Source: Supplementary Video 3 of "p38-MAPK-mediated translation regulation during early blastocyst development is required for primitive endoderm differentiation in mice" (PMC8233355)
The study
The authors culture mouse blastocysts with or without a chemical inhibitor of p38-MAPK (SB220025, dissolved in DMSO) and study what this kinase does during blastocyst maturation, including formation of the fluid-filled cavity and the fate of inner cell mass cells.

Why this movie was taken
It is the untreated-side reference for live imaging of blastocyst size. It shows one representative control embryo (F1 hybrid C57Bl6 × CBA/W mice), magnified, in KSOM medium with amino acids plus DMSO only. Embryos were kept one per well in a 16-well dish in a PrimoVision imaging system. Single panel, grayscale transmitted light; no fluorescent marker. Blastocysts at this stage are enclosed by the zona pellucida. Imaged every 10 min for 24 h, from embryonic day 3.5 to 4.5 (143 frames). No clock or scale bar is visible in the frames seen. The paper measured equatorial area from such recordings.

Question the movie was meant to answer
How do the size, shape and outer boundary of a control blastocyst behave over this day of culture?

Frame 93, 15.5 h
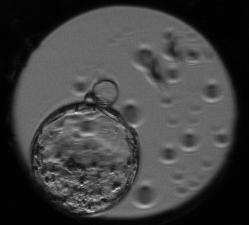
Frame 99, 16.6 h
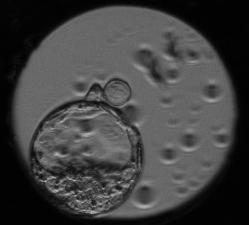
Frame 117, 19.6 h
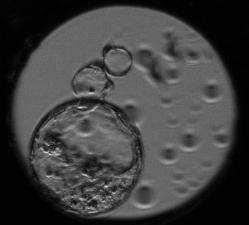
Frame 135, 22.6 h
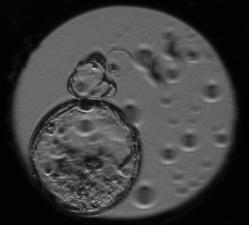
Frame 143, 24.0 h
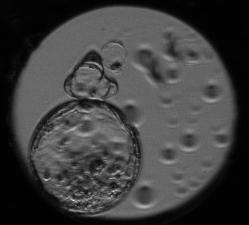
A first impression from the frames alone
The protruding pouch and the enclosed blastocyst lose volume in the same frame, repeatedly, so fluid leaves both rather than moving between them. Seen: the protrusion shrinks in the same 10-minute frame as embryo width at about 18.1, 19.8 and 23.3 h, with fainter joint dips at 21.6 and 22.3 h. The pouch loses a third or more of its outline while the embryo loses about 4-5% of its width. Both then refill. Inference: because both parts fall together, transfer from embryo to pouch cannot explain the losses. Either one connected lumen vents to the medium, perhaps through the unsupported pouch wall, or one contraction opens both. Blastocyst pulsing and collapse of small-hole hernias are known from other work. The frame-locked, unequal loss, with the unconfined chamber losing far more of itself, points to two hydraulically linked chambers of different compliance.

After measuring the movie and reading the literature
Escaping pouch and mouse embryo deflate together
In one mouse blastocyst squeezing out of its shell, the bulge outside and the body inside shrank in the same 10-minute interval in 7 of 7 shrinking events and then refilled, which suggests, but does not prove, one fluid-filled space leaking to the outside.

What cannot be tested here comes first: without dye, membrane label or faster imaging, neither a shared cavity nor the place of any leak can be shown.

What is seen is secure for one embryo. It is hatching through a narrow zona hole, with a pouch outside and most of the embryo inside. Between frames 104 and 143 the embryo boundary moved inwards in all six measured directions on seven occasions. The pouch outline fell on the same seven, by 50-69% in three large events (108, 118, 139) and by 6-24% in four small ones. The small ones are less secure: hand outlines were not blind, and the event at 104 has a starting area set by eye. An automatic outline falls in 6 of the 6 events it can measure, but also falls in some frames with no embryo drop, mostly where its mask is wrong. Change in the two parts correlates at 0.68 at zero lag and not at one or two frames either way. Background drift is at most 0.15 px.

Because both parts fall in 7 of 7 events, transfer from one to the other does not explain the drops. A continuous cavity leaking to the medium is the best reading for this embryo. The pouch is not a necessary vent: the same embryo collapsed on entry to frames 28, 54, 64 and 77, before the large pouch. Different compliance is untested.

In other control wells the result is split. Of 12 events viewed, 3 show joint loss, 3 show the embryo shrinking with the pouch intact, and 6 are unclear. The coupling should not be claimed for hatching embryos in general.

Before 4 of 7 drops the embryo stalled while the pouch grew, which leaves transfer between the parts possible. In 3 of those 4 the pouch gain does not make up the missing embryo growth, so an early leak is at least as good an account. The pause was noticed after measurement, and the pouch part of it is not significant in the earlier outline series.

The source paper plots pooled equatorial area and hatching in Fig. 1e and mentions pulsation, without this coupling. PMC5383253 already reports repeated collapse of the outside part and proposes inside-to-outside flow helped by the lack of zona resistance. What remains is a small addition: simultaneity, frame by frame, in one embryo. Dextran in the blastocoel, imaged every 10-30 s, would decide the cause.

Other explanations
(1) Contraction of the trophectoderm raises pressure and opens the leak (a trigger, compatible with the best reading), about 35%. For: embryo stall with pouch growth before 4 of 7 drops. Against: absent before 3 of 7 (104, 129, 133); an early leak would also stall growth.
(2) The pouch wall ruptures first and drains both (also a trigger), about 25%. For: the thin ballooned pouch at 138 has collapsed at 139. Against: four collapses before the large pouch.
(3) Two unconnected cavities contracting together, about 20%. For: 3 events in other wells with the embryo shrinking alone. Against: 7 of 7 in this embryo.
(4) Folding, rotation, focus or stage motion: about 15% for the small drops (104, 125, 129, 133), below 3% for the three large ones, where the neck stays in place and the background is stable.
(5) Embryo-to-pouch transfer as the whole explanation of the drops: rejected in 7 of 7, because both parts fall.
Different compliance of two chambers: not tested; the small pouch would lose a larger fraction anyway.

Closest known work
PMC5383253 (opened in passages), mouse '8'-shaped hatching by time-lapse, is nearest. Same: repeated collapse of the part outside the zona ('outside collapse', nearly 85% of such embryos), the proposal that water flows from the inside to the outside part, which expands readily because the zona does not resist it, and cited trophectoderm rupture as the cause of leakage. Different: it reports no inside collapse in such embryos, with a 50% area threshold that would not score the small embryo losses here. What is left as new is only the frame-by-frame simultaneity of the small embryo loss and the pouch loss, in one well-measured embryo.
PMC5911372 (opened, keyword search only, no match): mouse hatch dynamics.
PMC10546075, PMC6993166, PMC6334947 (not opened, seen in search): human blastocyst collapse and contraction.
Niimura 2003, on contractions in mouse blastocysts, is cited in PMC5383253 and was not read.

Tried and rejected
Fixed-threshold embryo width failed on the dark left edge and at 77-86; replaced by six-sector displacement. Automatic pouch masks took in an out-of-focus spot and the attached clear sphere, or were clipped at 137-138; hand polygons were added. Automatic pouch area in the 16-well movies caught debris, and several flagged drops there are defocus or detection errors, so no statistic from them is used. The hypergeometric value printed in a check is not used, because events were not independent of the hand outlining.

